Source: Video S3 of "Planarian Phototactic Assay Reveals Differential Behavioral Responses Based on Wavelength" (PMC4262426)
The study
The authors expose intact, asexual planarian flatworms (Schmidtea mediterranea, 6-9 mm long, starved at least one week) to light of different wavelength ranges, from ultraviolet to infrared, and record how they move. Planarians were already known to seek cover from white light.

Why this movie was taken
It is the red example (nominal 650 nm) of an assay also run with green and UV lasers. A single worm travels on the bottom of a 100 mm Petri dish of worm water, over white paper, under a stereomicroscope with the brightfield light at the lowest setting that allows recording. A laser pointer covered with pinholed tape is aimed in front of the worm, about one spot diameter (roughly 2.5 mm) away. The red spot is the laser light on the paper; there is no fluorescent marker or stain. Single view; no clock or scale bar is visible in the two frames seen, and the frame interval is not stated.

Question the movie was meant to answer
What does a moving worm do when a small spot of red light is placed in its path?

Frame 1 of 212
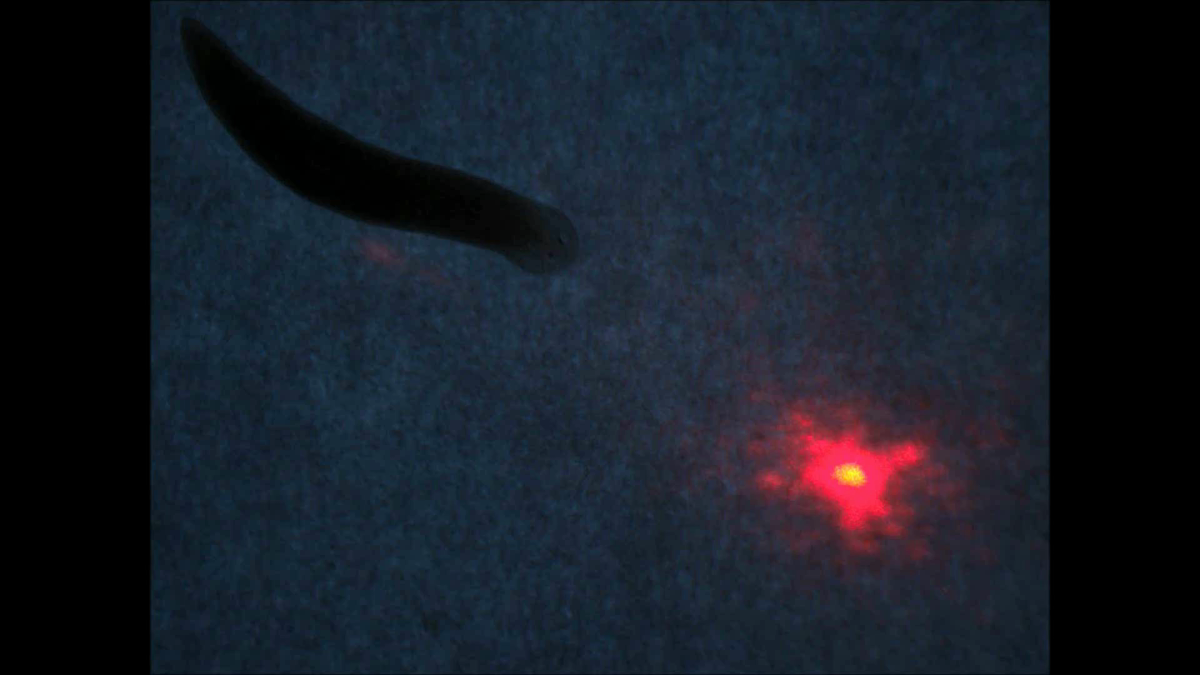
The system is an intact planarian steering by light. Its two dorsal eyes, visible as small marks in the paler head, each pair photoreceptor neurons with a pigment cup that shades them from one side, so comparing the eyes gives a direction to the light. From other work, the photoreceptor axons run to the bilobed brain, partly crossing, and rhabdomeric opsin initiates the signal. Planarians normally glide on mucus, driven by beating ventral cilia, while body-wall muscle bends the head to steer; strong irritation can switch them to muscular, inchworm-like movement.

The experiment asks whether red light is enough to engage this avoidance circuit. Planarian eyes are reported to be most sensitive to shorter, blue-green wavelengths, so 650 nm may drive them weakly, though a bright laser could partly compensate. Extraocular light sensing and local heating are other possible inputs.

At this moment the worm is stretched out in a shallow curve, its head smooth and rounded and its tail tapered, a posture consistent with gliding, though one frame cannot show movement. The head points roughly toward the spot, which lies ahead and somewhat to the worm's right, less than a body length away. The head has not entered the bright spot, and no recoil or sharp turn is evident, but faint scattered light may already reach the animal.

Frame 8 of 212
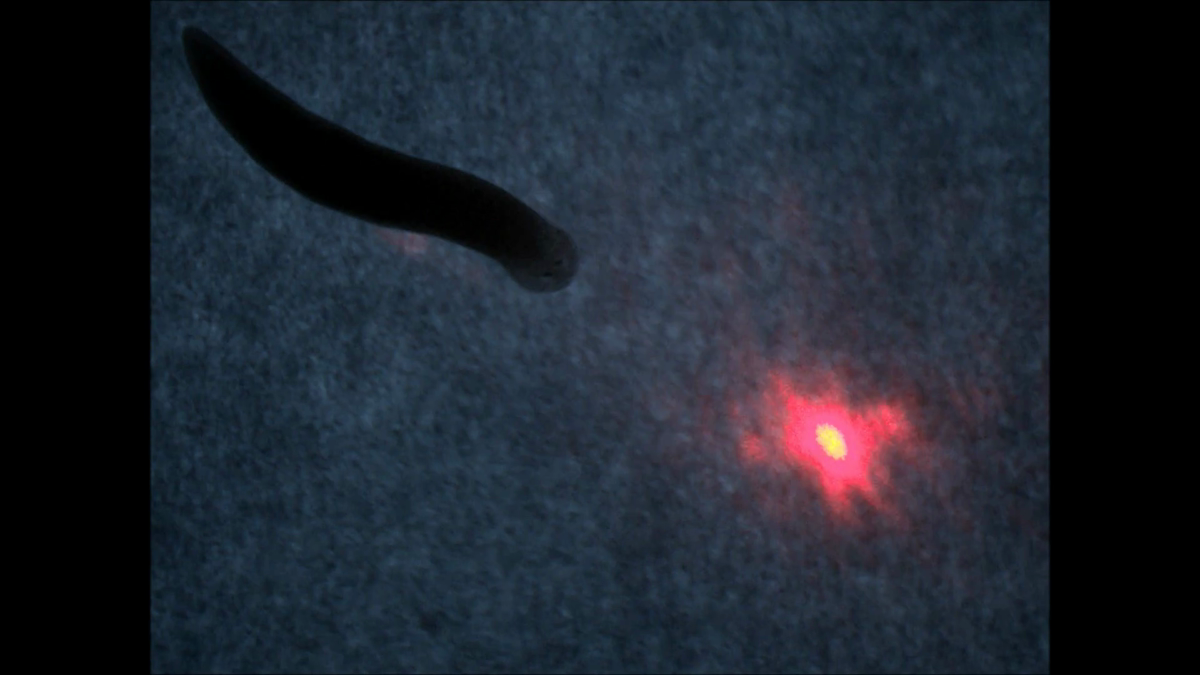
The worm is already gliding and steering with its head, and the turn cannot yet be read as avoidance of the red light. The line between its eyes has rotated about 18 degrees to its right, the side where the spot lay, while its tail has advanced by about 2% of a body length along the line of the body. The spot has meanwhile come closer and round to almost straight ahead, slightly left of the turned head, presumably because the experimenter moved the pointer.

Such a bend probably comes from longitudinal body-wall muscle shortening on the right while the left side relaxes. It could be ordinary exploratory head-swinging; a single bend cannot establish attraction. The head has neither recoiled nor contracted, and the smooth outline gives no sign of inchworm-like movement, so any scattered red light reaching the eyes has not triggered visible avoidance. The head remains outside the bright spot, so direct illumination is still untested. The picture stays frozen and then jumps, so the order of turn and spot movement is hidden and true speed cannot be judged.

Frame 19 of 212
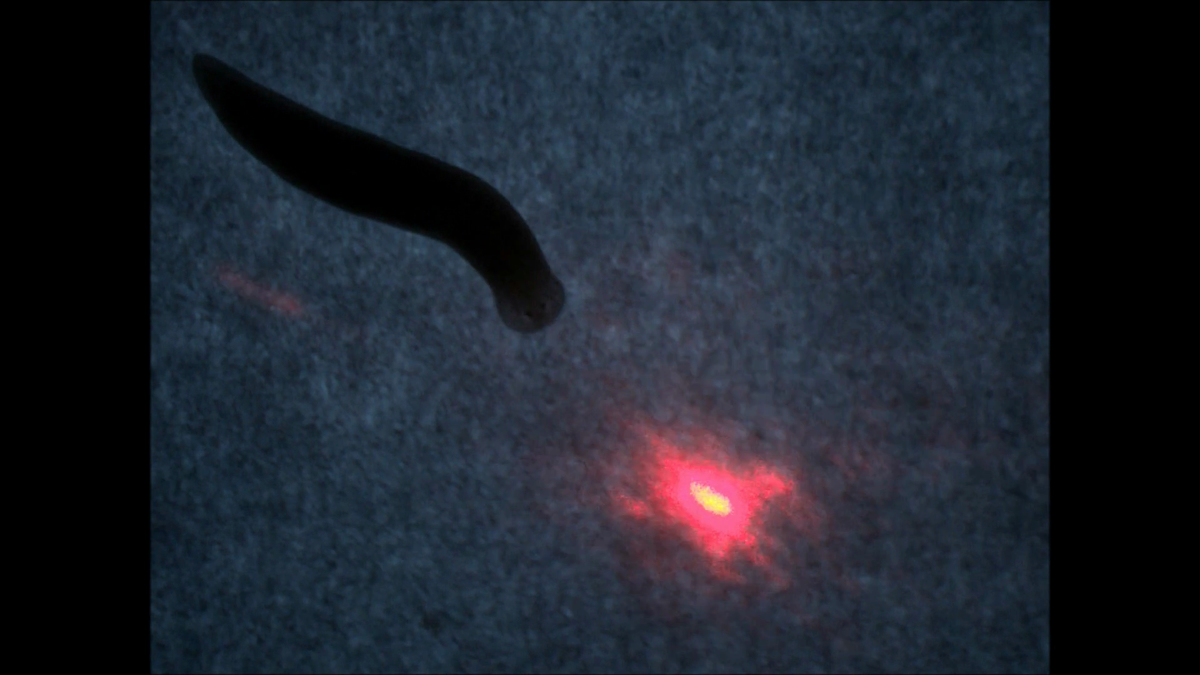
The worm keeps gliding while its right turn deepens. Its tail has advanced by about 5-6% of a body length along the line of the body. Most of the turn comes in the first of two jumps, when the line between the eyes swings nearly 20 degrees further right; in the second the head already rotates partly back although the neck stays bent. The smooth, extended outline, without shortening or humping, fits cilia-driven gliding with body-wall muscle steering: probably longitudinal fibres stay shortened on the right behind the head, while the trunk follows.

The experimenter has shifted the spot in the same direction and closer, to about the nominal one-spot gap. The light is now ahead of the head and somewhat to the left of the neck's axis, so this turn no longer reads as steering toward it. It could be a continuing spontaneous turn with the pointer chasing the head, or a mild turn away from scattered light reaching the left eye. The main head swing and a spot move happen in the same jump, so their order is hidden. There is still no recoil or halt, and the bright spot has not touched the head, so strong avoidance at this distance is not evident.

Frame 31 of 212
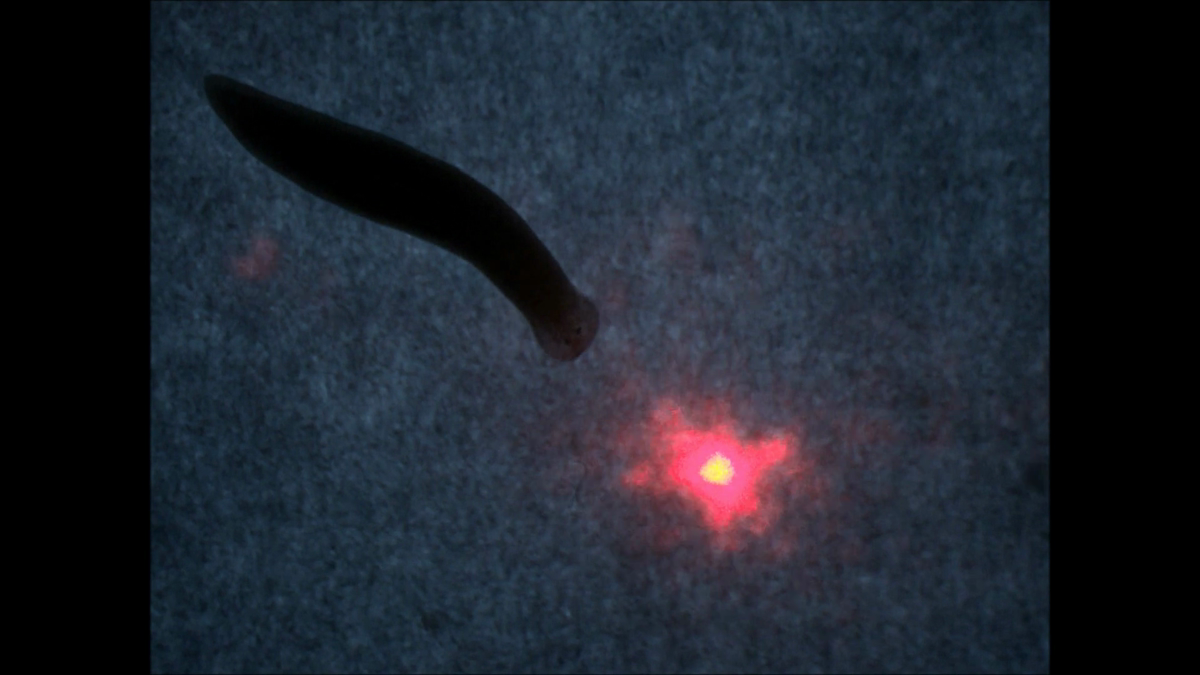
The worm keeps gliding toward the red light and its right turn is now easing. Head and tail have both advanced by a small fraction of a body length. The bend behind the head has opened, and the head has swung back somewhat to the worm's left, toward the spot. The longitudinal muscle on the right is probably relaxing while ventral cilia keep pushing the extended body forward.

This weakens the earlier idea that the right turn was avoidance through the left eye, since the turn shrank as the light came nearer. Ordinary side-to-side head steering explains it better, and it does not show attraction. The gap has closed from both sides, as the worm advanced and the experimenter moved the spot nearer. The head now looks faintly lit, so weak scattered red light probably reaches the eyes, yet there is no halt, shortening or recoil. That fits a weak drive of the photoreceptors at this wavelength, though the head has not yet met the bright spot.

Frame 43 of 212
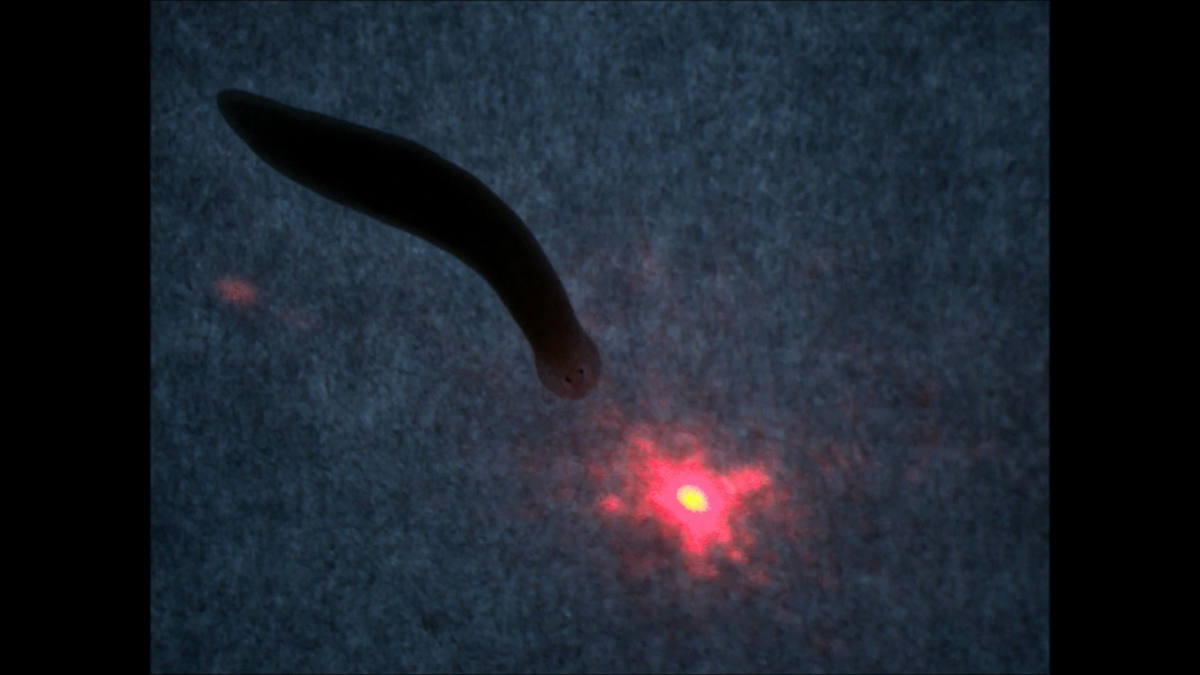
The worm keeps gliding and bends its head further to the right, with no clear avoidance of the red light. Its head first swings right by roughly 10 degrees and narrows to a blunter point, then broadens again with hardly any return to the left, while head and tail both advance by less than a tenth of a body length. Shortening of longitudinal muscle on the right could make the bend, with transverse fibres, or a tilt of the head, making it look narrower.

The rightward swing comes as the experimenter shifts the spot toward the worm's left flank and the head looks more reddened, so a brief, weak turn away from left-eye input is possible. The spot then moves round in front and slightly closer, and the bend neither reverses nor grows much, which is equally consistent with exploratory steering.

The neck ends bent further right than before, so the earlier easing was temporary. The body stays extended without recoil, and the head remains outside the bright core.

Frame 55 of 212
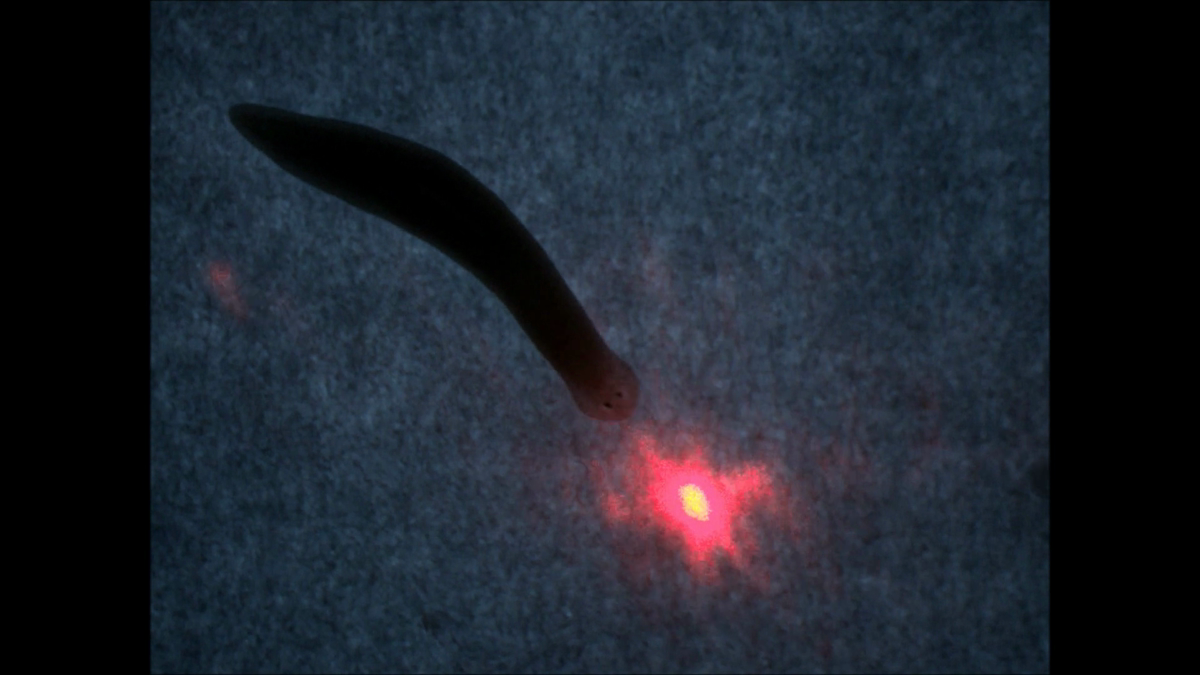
The worm is now closing on the red light by its own movement, and it steers toward the light rather than away. The spot stays almost in place while the head advances by about a tenth of a body length and swings to the worm's left. The line between the eyes has turned with it, so the light now lies almost straight ahead. The tail covers less than half the head's distance: the body itself lengthens by about 5% as the neck bend opens. Ciliary gliding is therefore probably joined by a change in muscle tone, with longitudinal fibres relaxing, most on the right, while circular fibres hold or tighten.

This further weakens the suggestion that the earlier rightward swing was avoidance through the left eye. The head margin has reached the fringe of the glow and looks redder, yet the body stretches instead of recoiling or shortening. Red light is therefore probably a weak input to the avoidance circuit, though the bright core has not reached the eyes. One approach during ordinary head-swinging does not show attraction.

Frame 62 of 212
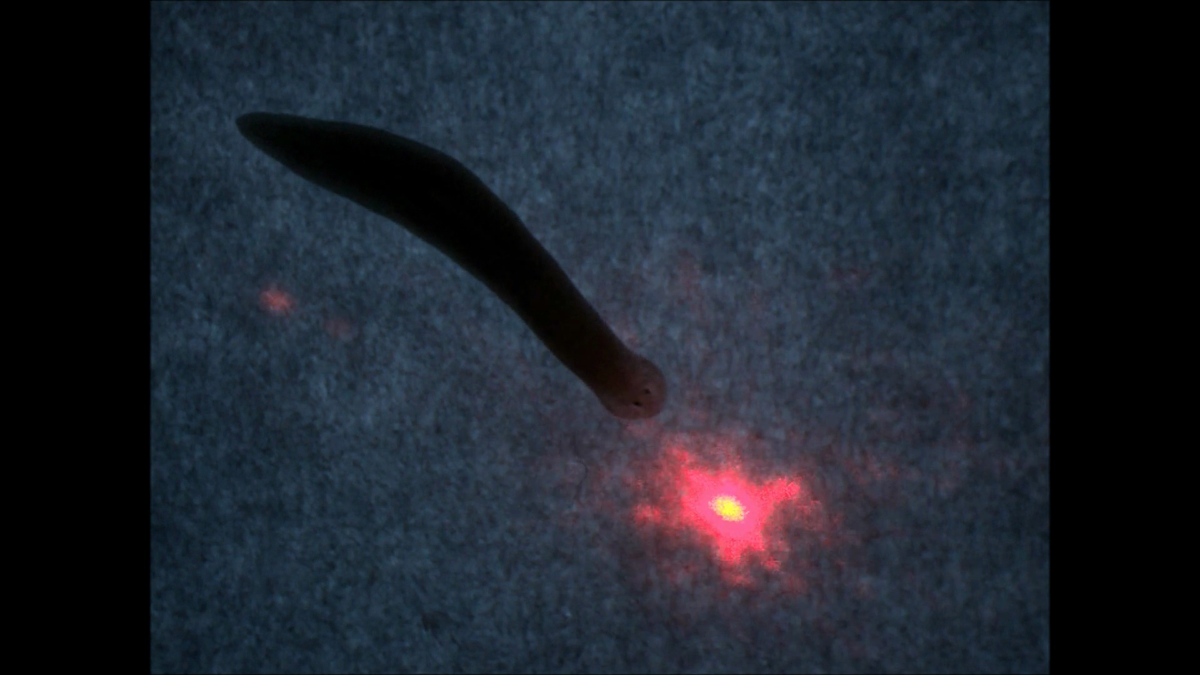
The worm keeps gliding and continues swinging its head to the left, again without recoiling from the red light. Head and tail both advance by a few percent of a body length, while the neck also shifts left and the bend behind it straightens further. This fits continued ciliary propulsion, probably with longitudinal muscle on the right still relaxing or the left side shortening slightly.

The worm is no longer closing the gap: the experimenter has moved the spot ahead in the same jump, leaving it slightly farther away and a little to the right of the neck's axis. The head looks less reddened, so its eyes probably receive less scattered light. The leftward shift could be a mild deflection from the spot, but it carries on a swing that began earlier and the order of head and spot movement is hidden, so ordinary exploratory steering remains at least as likely. The extended body shows no shortening, and the bright core still has not touched the head.

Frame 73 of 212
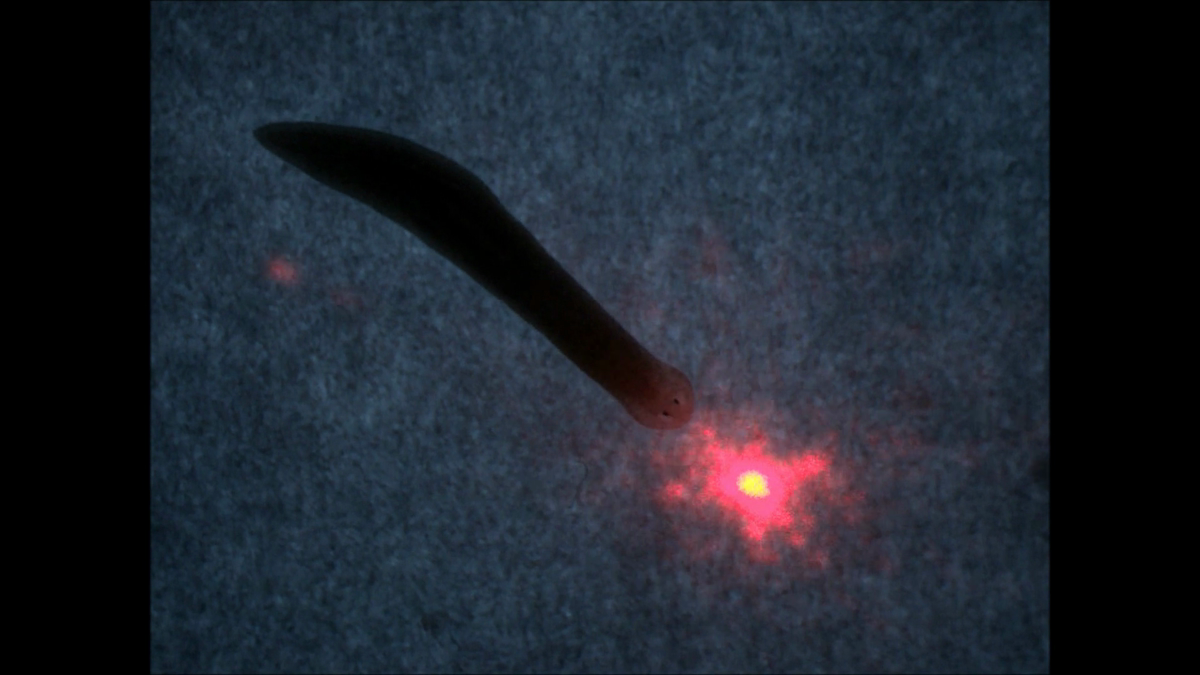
The worm glides on toward the red light without recoiling, even as its head becomes more strongly lit. It moves in two stages: the head first shifts left, while the experimenter brings the spot round from its right to almost straight ahead and nearer. Then the head advances along its own axis toward the light, slightly outpacing the spot and closing the gap a little further by its own travel.

The earlier leftward shift could have been a mild deflection from light on the right. That reading is now weaker, because the worm does not turn again once the light is in front and closer. With the spot nearly central, the two eyes should receive similar input, giving little left-right difference to steer by, so the lack of a turn alone does not show that red goes undetected. The absence of a halt or shortening still fits weak drive of the avoidance circuit. The tail follows and the body stays extended, as expected for ciliary gliding. The head now meets only the glow's fringe.

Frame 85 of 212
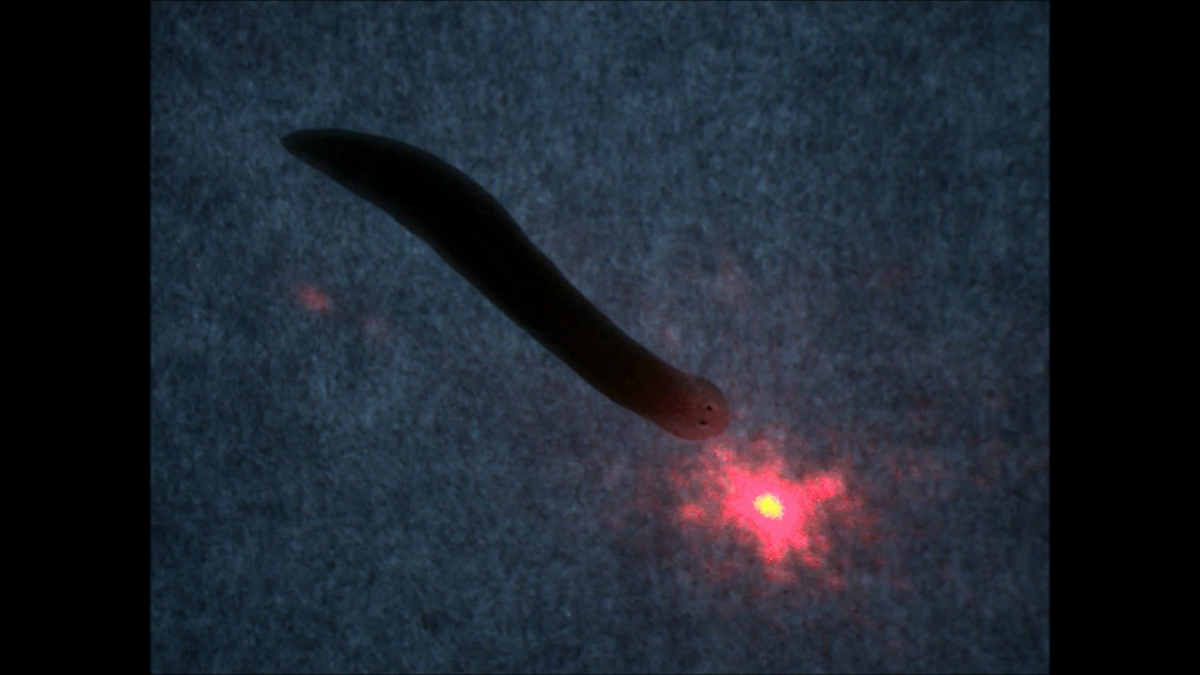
The worm keeps gliding but now turns its head left, so the red light no longer lies straight ahead. In the first jump the head swings left while the spot stays almost in place. The light is therefore left on the worm's right, and the head slips past slightly closer to it. The leftward turn continues as the experimenter moves the spot ahead, restoring roughly the earlier gap.

The neck now curves left, so longitudinal muscle on the left is probably shortening, beyond simple relaxation on the right. Because the spot barely moved at first, this is the clearest turn away from the light so far. With the light front-right, the right eye probably receives more of it, which would favour further left steering. The turn is small, though, and continues an earlier leftward swing, so exploratory steering remains equally plausible. The tail follows steadily and the body stays extended, so the reddened head triggers no recoil or break in gliding.

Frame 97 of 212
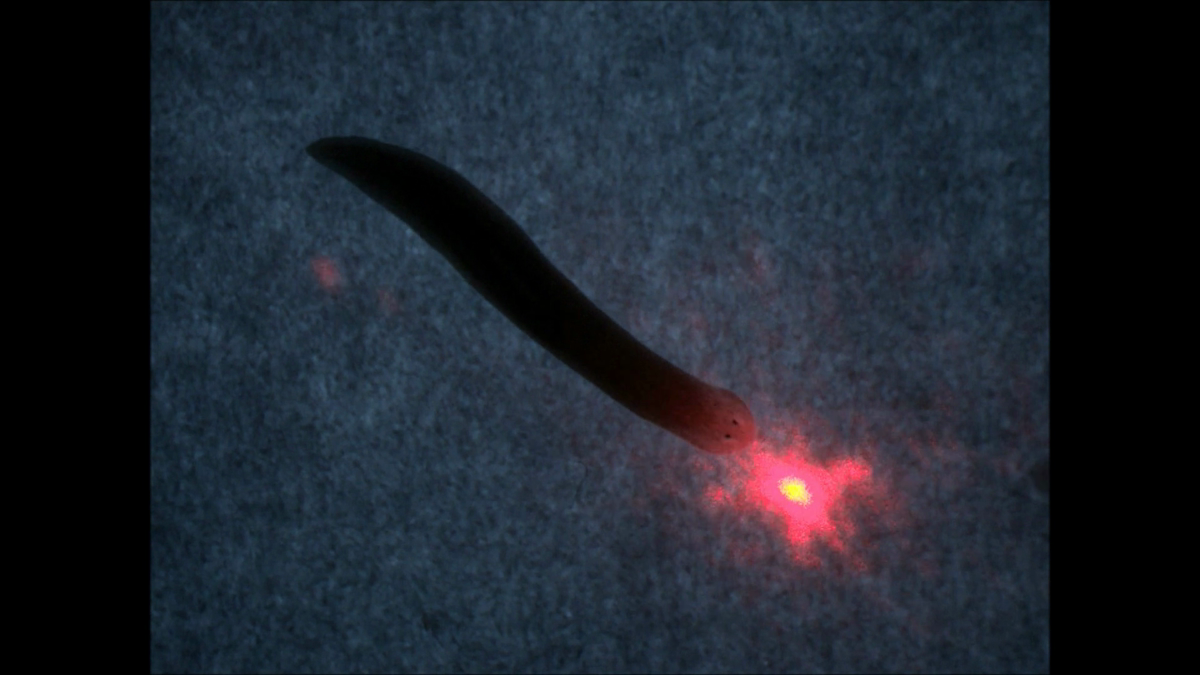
The worm has stopped turning left and glides on without recoil, although the light has come nearer and still lies to its front-right. Head and tail each advance by about 5% of a body length with little change in body shape, so ciliary propulsion appears steady and the muscle tone holding the slight left curve is probably unchanged.

The experimenter first swings the spot closer to the worm's path. Next the spot moves only slightly, and the head outpaces it, narrowing the gap by its own travel. The eyes' orientation barely changes, leaving the light nearer the midline than before but still off to the right.

If stronger right-eye input had driven the earlier turn, more left steering would be expected now; its absence weakens that reading and favours exploratory steering. The head is more reddened and its edge touches the glow, so red light probably reaches the eyes but drives avoidance weakly. The bright core remains ahead of the head.

